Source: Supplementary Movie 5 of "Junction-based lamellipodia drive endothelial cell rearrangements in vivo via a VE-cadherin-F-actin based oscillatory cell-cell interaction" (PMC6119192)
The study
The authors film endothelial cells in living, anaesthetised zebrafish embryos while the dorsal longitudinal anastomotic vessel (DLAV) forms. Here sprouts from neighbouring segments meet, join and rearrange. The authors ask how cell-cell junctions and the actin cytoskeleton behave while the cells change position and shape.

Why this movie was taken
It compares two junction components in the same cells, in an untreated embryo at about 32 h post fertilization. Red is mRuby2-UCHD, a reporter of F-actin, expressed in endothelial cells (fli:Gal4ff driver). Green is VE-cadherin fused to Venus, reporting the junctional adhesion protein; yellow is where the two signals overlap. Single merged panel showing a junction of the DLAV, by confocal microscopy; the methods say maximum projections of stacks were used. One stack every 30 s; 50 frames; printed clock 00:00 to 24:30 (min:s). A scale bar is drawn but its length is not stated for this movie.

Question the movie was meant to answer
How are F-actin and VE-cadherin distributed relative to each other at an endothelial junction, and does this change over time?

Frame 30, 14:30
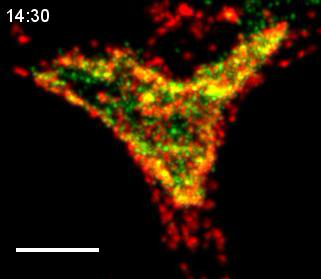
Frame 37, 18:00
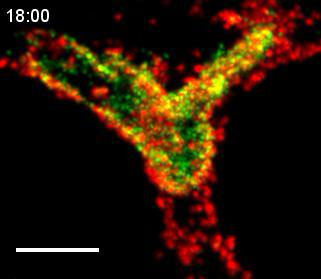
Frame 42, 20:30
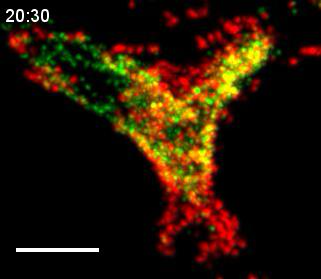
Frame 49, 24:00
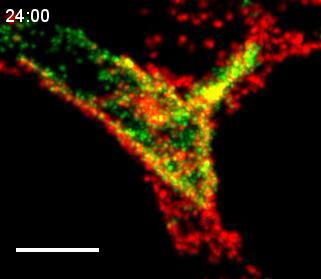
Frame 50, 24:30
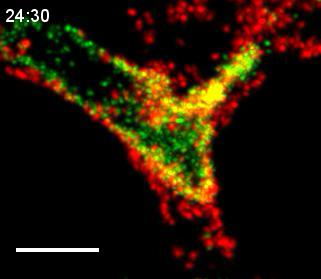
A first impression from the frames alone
A lengthening stretch of junction keeps VE-cadherin while largely losing F-actin. Seen: from about 20:30 this line is mostly cadherin, with only brief actin beads, while the stalkward line a short distance away is well labelled with actin by 24:00. Established: adherens junctions are generally thought to need actin linkage for strength. Inference: the two sides of one arm may be in different mechanical states, one braced and one slack or newly laid, or cadherin may be held there by cis clustering or by actin too sparse for UCHD to report. Adhesion outlasting visible actin is the reverse of the actin-first pattern stressed elsewhere in the movie.

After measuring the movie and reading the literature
Junction actin drops out while cadherin stays
Along one edge of one contact between zebrafish blood-vessel cells, the visible actin signal fell almost to nothing twice, recovering once in between over about two minutes, while the adhesion protein VE-cadherin changed far less.

What cannot be tested comes first: there is no second actin reporter, raw stack or other VE-cadherin/F-actin movie, and nothing measures tension or cadherin turnover. The finding rests on one junction line in one embryo.

On that line the contrast is real but its time course differs from the first description. Mean red along the upper (DLAV-side) edge was 109-148 in frames 37-41, 16 at frame 43, 97 at frame 47 and 18-30 in frames 48-50. VE-cadherin stayed between 69 and 135. Shifting the hand-placed ends, changing threshold or tracing on both channels gave the same pattern. So there are two drops with one recovery, not a steady loss.

The asymmetry is partial. Actin varied by 62% on the upper line and 22% on the stalkward line, but the latter was also low over about 30% of its length at frames 41, 42 and 50. The lobe's right edge never dropped. Segments with cadherin and little red occur elsewhere too: 5 of 1569 in frames 37-49, 7 of 117 in frame 50 and 147 of 5084 in frames 1-12, though these were not restricted to junction lines.

'Empty' must be read with care. Images were deconvolved, smoothed, background-subtracted and contrast-adjusted, and blank background is zero. The movie shows UCHD below the display floor, not cadherin free of F-actin.

Movie 6 does not supply a clean repeat. A ZO1 line keeps ZO1 while red falls, but normalising to its other line leaves a noisy decline, 1.20 to 0.77, ending at 1.30.

The best reading is the low phase of fluctuating junctional actin (inference, about 55%); processing of a weak signal is a serious rival (35%). The paper reports actin oscillation, but its plotted swings are much smaller and lack cadherin, the two lows here are 2.5 min apart rather than a 6-min cycle (Fig. 2e), and no protrusion was tied to them. Its figure from this movie shows another region and earlier time; its model keeps actin at the stable junction.

The nearest opened paper reports, in cultured endothelium, branched actin dissociating before VE-cadherin plaques cluster into the junction. Cadherin outlasting actin is therefore of a known kind. What is left as new is only how deep and one-sided the fall is along a whole stretch in a living embryo, seen once. The braced-versus-slack and cis-clustering proposals remain untested, and elongation of this particular line was not measured.

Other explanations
(1) Detection and processing, about 35% as main cause and certainly contributing: photon-limited UCHD signal, deconvolved, Gaussian filtered, background-subtracted and contrast-adjusted, so weak actin falls under the floor; beaded red; movie-wide red falls 44.6 to 32.3. Against: lobe edge never low, near-full recovery at f47. (2) Slack versus braced mechanical states, about 5%: for, upper CV 0.62 against 0.22; against, actin returns and the stalkward line also gaps; tension untested. (3) Focal depth or sequential-channel mismatch, about 3%: green stays traceable and offset is 0-2 px; raw stacks unavailable. (4) Mosaic or low-UCHD cell, about 2%: same line bright at f37-41 and f47. Bleaching alone is rejected by the recovery and by the bright right arm (159-202). Cadherin held by cis clustering is a possible mechanism, not tested.

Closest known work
Nearest: PMC5738342 (Cao 2017, passages opened): in HUVEC, branched actin and ARP2/3 dissociate at the end of a JAIL and VE-cadherin plaques then cluster into the junction. Same: cadherin outlasts an actin burst. Different: culture, lamellipodial plaques, ARP2/3 reporter. PMC6119192 (source, opened): same movie, oscillating actin; no cadherin-kept actin-low phase described. PMC7815704 (review, passages opened): actin depolymerises at the JAIL front, plaques cluster; links JAIL to zebrafish JBL. PMC13137838 (passages opened): junctional actin gained then dissociated under shear stress in HUVEC; slower. PMC8380458 (passages opened): same fish reporters, no such state in the passages read. PMC2845098 and PMC3742192 (search openings only): leads only. Left as new: a deep, brief, mostly one-sided fall of UCHD signal along a whole stretch of one living junction with VE-cadherin present.

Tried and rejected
Rejected: channel offset or displaced red (wider windows, shift test); hand-placed trace ends, threshold choice and tracing on green alone; duplicate frames; bleaching alone; low-expressing cell. Also rejected: permanent loss (recovery at f47), uniqueness to this line (stalkward gaps; other segments), and Movie 6 as a clean repeat (normalised fall only 1.20 to 0.77). The reverse test, red kept and green low, is common (125/566 in f37-49) because red also marks regions away from the junction, so it does not calibrate noise on the line.

